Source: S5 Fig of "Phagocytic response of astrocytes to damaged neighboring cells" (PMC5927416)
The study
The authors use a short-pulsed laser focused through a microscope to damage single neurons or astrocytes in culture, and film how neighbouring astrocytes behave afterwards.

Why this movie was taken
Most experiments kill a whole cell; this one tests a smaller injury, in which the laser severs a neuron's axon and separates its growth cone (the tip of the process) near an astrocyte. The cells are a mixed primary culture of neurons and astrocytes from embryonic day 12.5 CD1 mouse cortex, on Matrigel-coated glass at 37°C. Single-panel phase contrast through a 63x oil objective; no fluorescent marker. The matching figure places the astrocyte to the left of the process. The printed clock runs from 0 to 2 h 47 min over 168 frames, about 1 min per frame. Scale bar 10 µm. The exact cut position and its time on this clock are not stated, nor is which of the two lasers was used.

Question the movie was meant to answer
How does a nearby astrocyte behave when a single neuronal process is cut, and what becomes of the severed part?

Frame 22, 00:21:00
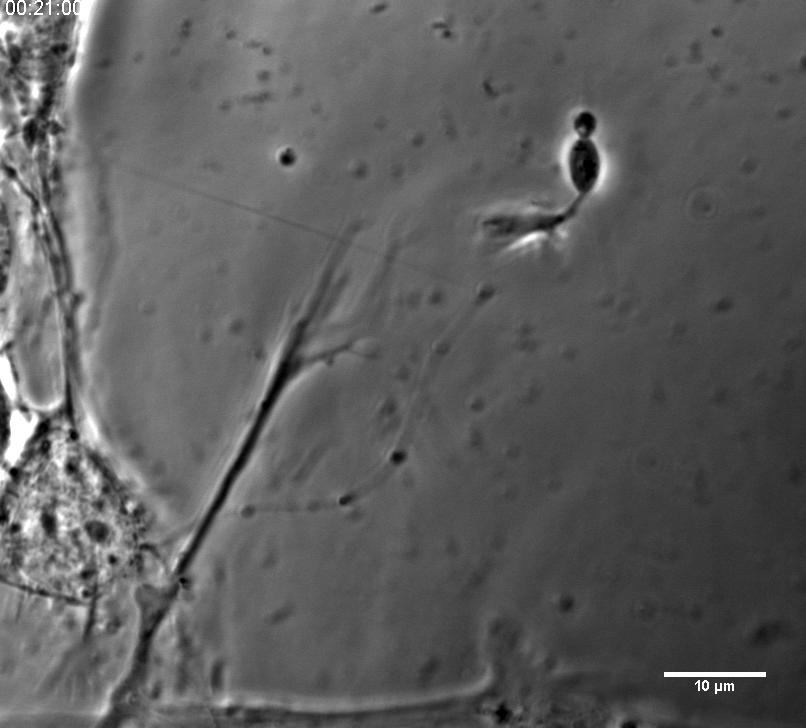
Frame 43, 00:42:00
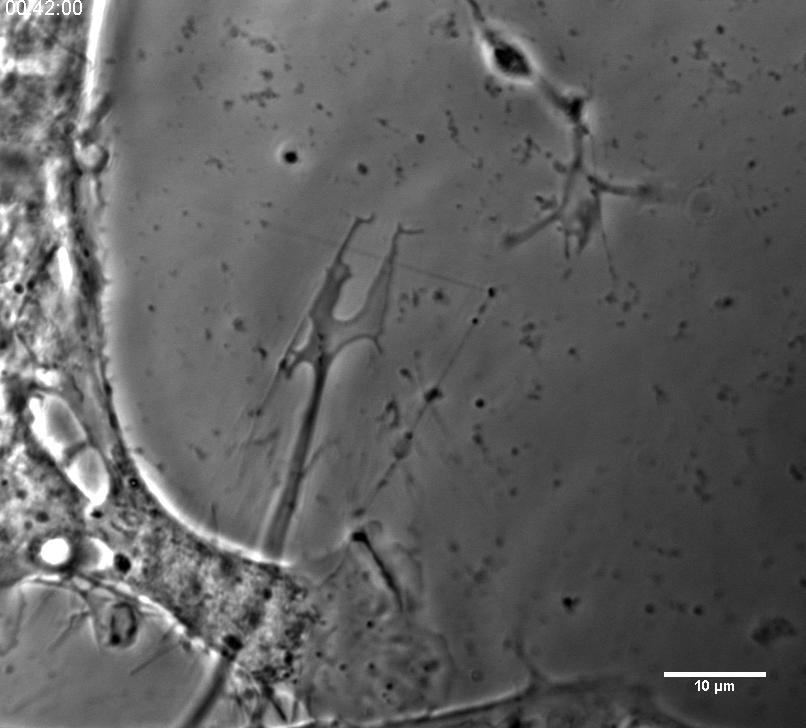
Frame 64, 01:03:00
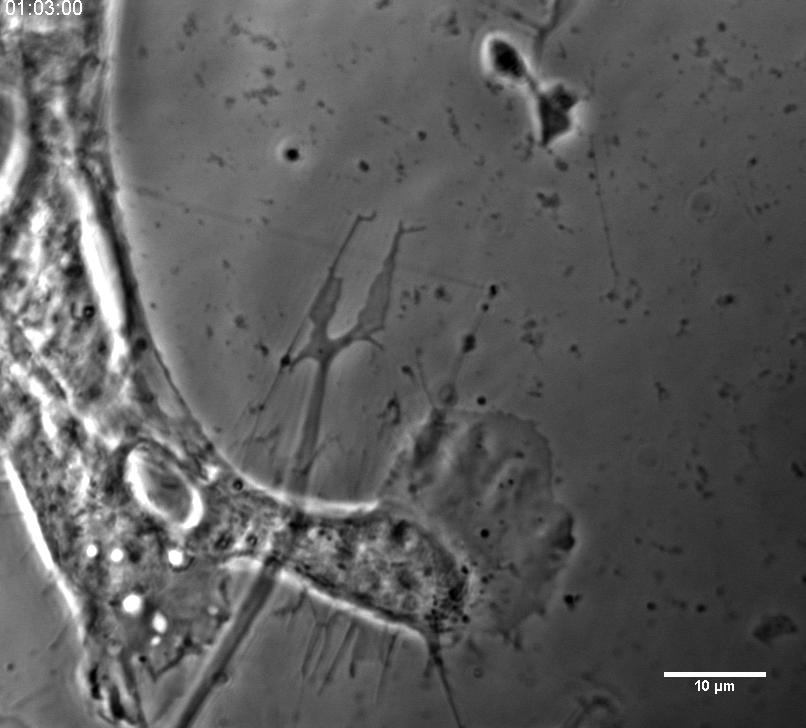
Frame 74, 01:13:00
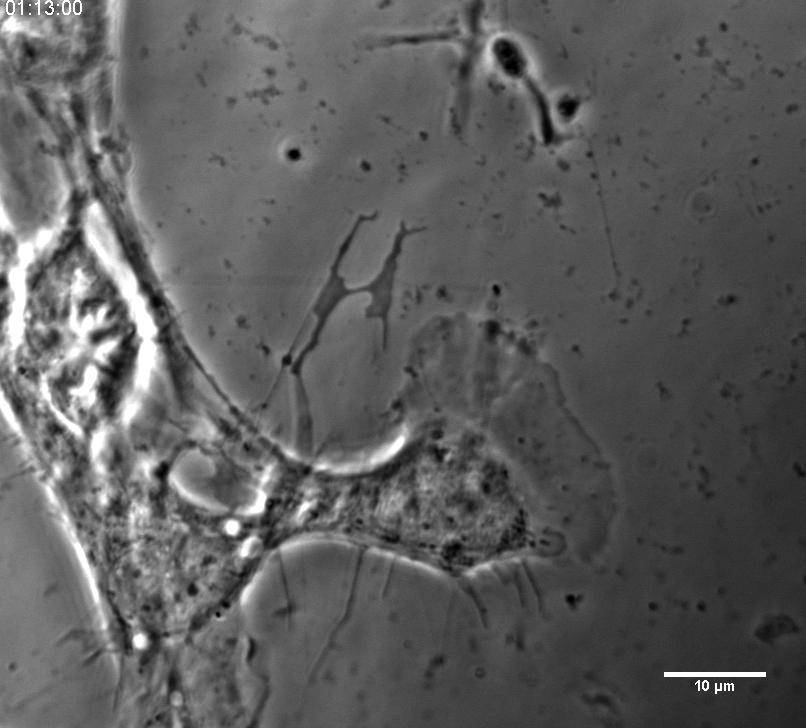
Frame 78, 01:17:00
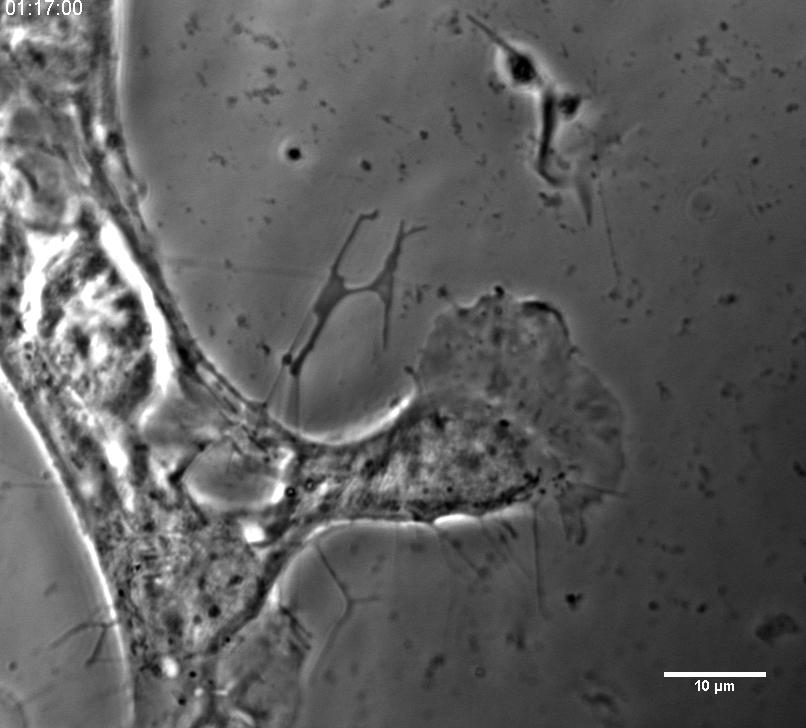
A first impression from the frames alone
A very thin, straight thread appears to link the cell mass to the severed branch's remnant and pivots about the anchored bead. Seen: a faint straight line leaves the edge of the left-hand mass at 0:21. It shows again in sampled frames from about 0:47 to 1:17, running past or over the surviving growth cone toward the remnant's fixed far bead, roughly 35-40 µm away by the scale bar. A short stretch between growth cone and bead shows at about 0:33-0:38. Its cell-side end moves down with the cell edge while the bead end stays put, so the line flattens (clear by 1:11). A scratch or debris would not turn like this. Inference: it is a taut membrane tether, long filopodium, nanotube-like bridge or thin neurite between the mass and injured axon. It could carry tension, calcium or material, and it may explain why the remnant has a fixed far end toward which its beads creep. The earlier notes do not mention it.

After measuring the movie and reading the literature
A long thin thread reaches the cut axon
In one film, about seven minutes after a neuron's process was cut by laser, a hair-thin strand about 30-40 µm long became visible between a neighbouring cell mass and the cut tip and stayed for about an hour; it is probably a very long cell extension of a kind already known.

This is one thread, at one cut axon, in the only axon-cut movie. Injury dependence, targeting, sender identity, tension and transfer cannot be tested here, and the one attachment test that could be run came out against: cell-edge motion does not predict the thread's motion frame by frame (r=0.15, p=0.16, n=46).

When the laser severs the right-hand branch (between frames 7 and 9), a thin beaded remnant is left, ending in a dark bead. By eye that bead lies at the authors' cut line in Fig 5. The first reader's thread runs to this bead, and it is real.

It is not visible in frames 9-13. In frame 14 a faint wavy strand lies on the cell side of the surviving growth cone; in frame 15 a stub points at the bead; by frames 17-18 a straight line spans the gap. A drift-corrected line search gives z 3.0-4.4 before frame 18 and above 6 in 48 of the next 59 frames. It misses frames 14-17, and a local detector overlaps its early range in some frames, so early absence rests mainly on the eye. The bead end is steady (s.d. 2.5 px) while the cell end swings through about 100 px. When focus shifts in frames 22-23 the cell side sharpens and the bead side fades, so the thread appears raised near the cell. Near the cell it has a thicker base by frames 69-80. These facts exclude a scratch.

The best reading is a long thin filopodium from the left-hand mass that touched down on the cut end and straightened (inference, 0.6). In S7 an astrocyte sends a similar raised filopodium onto a laser-killed neuron, but it is brief; 0 of 5 other movies show a lasting straight bridge. A neuronal process, growth from the cut end, or a strand floating unseen before the cut remain possible. The suggestion that the thread explains the fixed end fails: the bead was in place before the thread appeared.

The authors report first contact at 22 min and the passages read do not mention this thread, although Fig 5 at 69 min shows it faintly. They do report thin astrocyte filopodia reaching dying cells or debris, and contact by 48% of isolated astrocytes 30-40 µm away. Others describe astrocyte processes gathering corpses and neuron-to-astrocyte nanotubes. What is left as new is a single early, hour-long bridge to a cut tip.

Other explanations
1. A thin process of a neuron in the mass, or a nanotube from it: 0.2. For: the culture is mixed, and neurons are reported to extend nanotubes to astrocytes while astrocytes were not seen to do so (PMC3469499). Against: the one comparable strand in these movies comes from an astrocyte.
2. A filopodium grown from the cut end or its bead to the mass: 0.1. For: the bead sprouts stubby motile processes at frames 15-20. Against: the cell-side piece is seen first (frame 14), and the thicker base is at the cell.
3. A pre-existing suspended strand, or drifting strand or debris, that caught on the bead: 0.1. For: frames before 14 are focused at the substrate, neither detector can exclude it, and the near end does not follow the cell edge frame by frame. Against: its cell end persists and thickens at the cell edge.
4. Scratch, optical or compression artefact: under 0.01. It pivots near the bead, changes with focus, and becomes visible only after the cut.
5. Side claim that the thread explains the remnant's fixed far end: not supported. The bead sits at nearly the same place in frames 8-13, before the thread. Around frames 14-17 the nearby remnant strand bows and the cut end moves about 5-7 px, right and up, so it does not show a pull toward the cell.

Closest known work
NEAREST: PMC5927416 (source; opened). Same: thin astrocyte filopodial contacts to dying cells or debris, with contact frequency at 30-40 µm. What is left as new: only this one early, hour-long bridge to the cut end of an axon, which the passages read do not mention.

- PMC3312890 (opened, passages read): astrocyte processes adhere to dead cells after scratch injury and gather them toward the cell body. Differs: whole corpses, and no hair-thin suspended bridge in the passages read.
- PMC3469499 (opened, passages read): thin substrate-independent nanotubes between young neurons and astrocytes by a filopodial mechanism, mean lifetime 15 min; F-actin-negative ones average 29.7 µm. Similar look and length. Differs: no injury, sent by neurons and never by astrocytes, and shorter-lived than the roughly 60 min here.
- PMC12938150 (review; opened, passages read): stress-induced astrocyte nanotubes and their direction. General mechanism only.
- PMC7481337 (opened, passages read): same laser-injury approach with calcium; no thread in the passages returned.

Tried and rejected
- Cell-edge texture tracking to prove the near end rides with the cell: came out against frame by frame (r=0.15, p=0.16, n=46). Summed displacements were similar (86 against 90 px), but outlier steps make that unreliable. A first version failed on a software argument.
- The full-length line detector as a pre-cut negative control: weak, because it also misses frames 14-17.
- The local detector beside the bead: separates most frames in grey levels, but 2.2-2.9 in frames 16, 22-23 and 25-28 is close to the early maximum of 2.0, and noise-scaled values overlap.
- Automatic scale-bar measurement: failed (it picked up something 36 px wide), so the bar was read from the supplied sheet.
- Bead against laser line in Fig 5: compared by eye only, not registered.
- Thread width: values of 3-11 px vary with focus and are not interpreted.
- Pull on the remnant: the strand bows as the thread appears, but the bead does not move toward the cell, and the offset values are noisy. Not claimed.

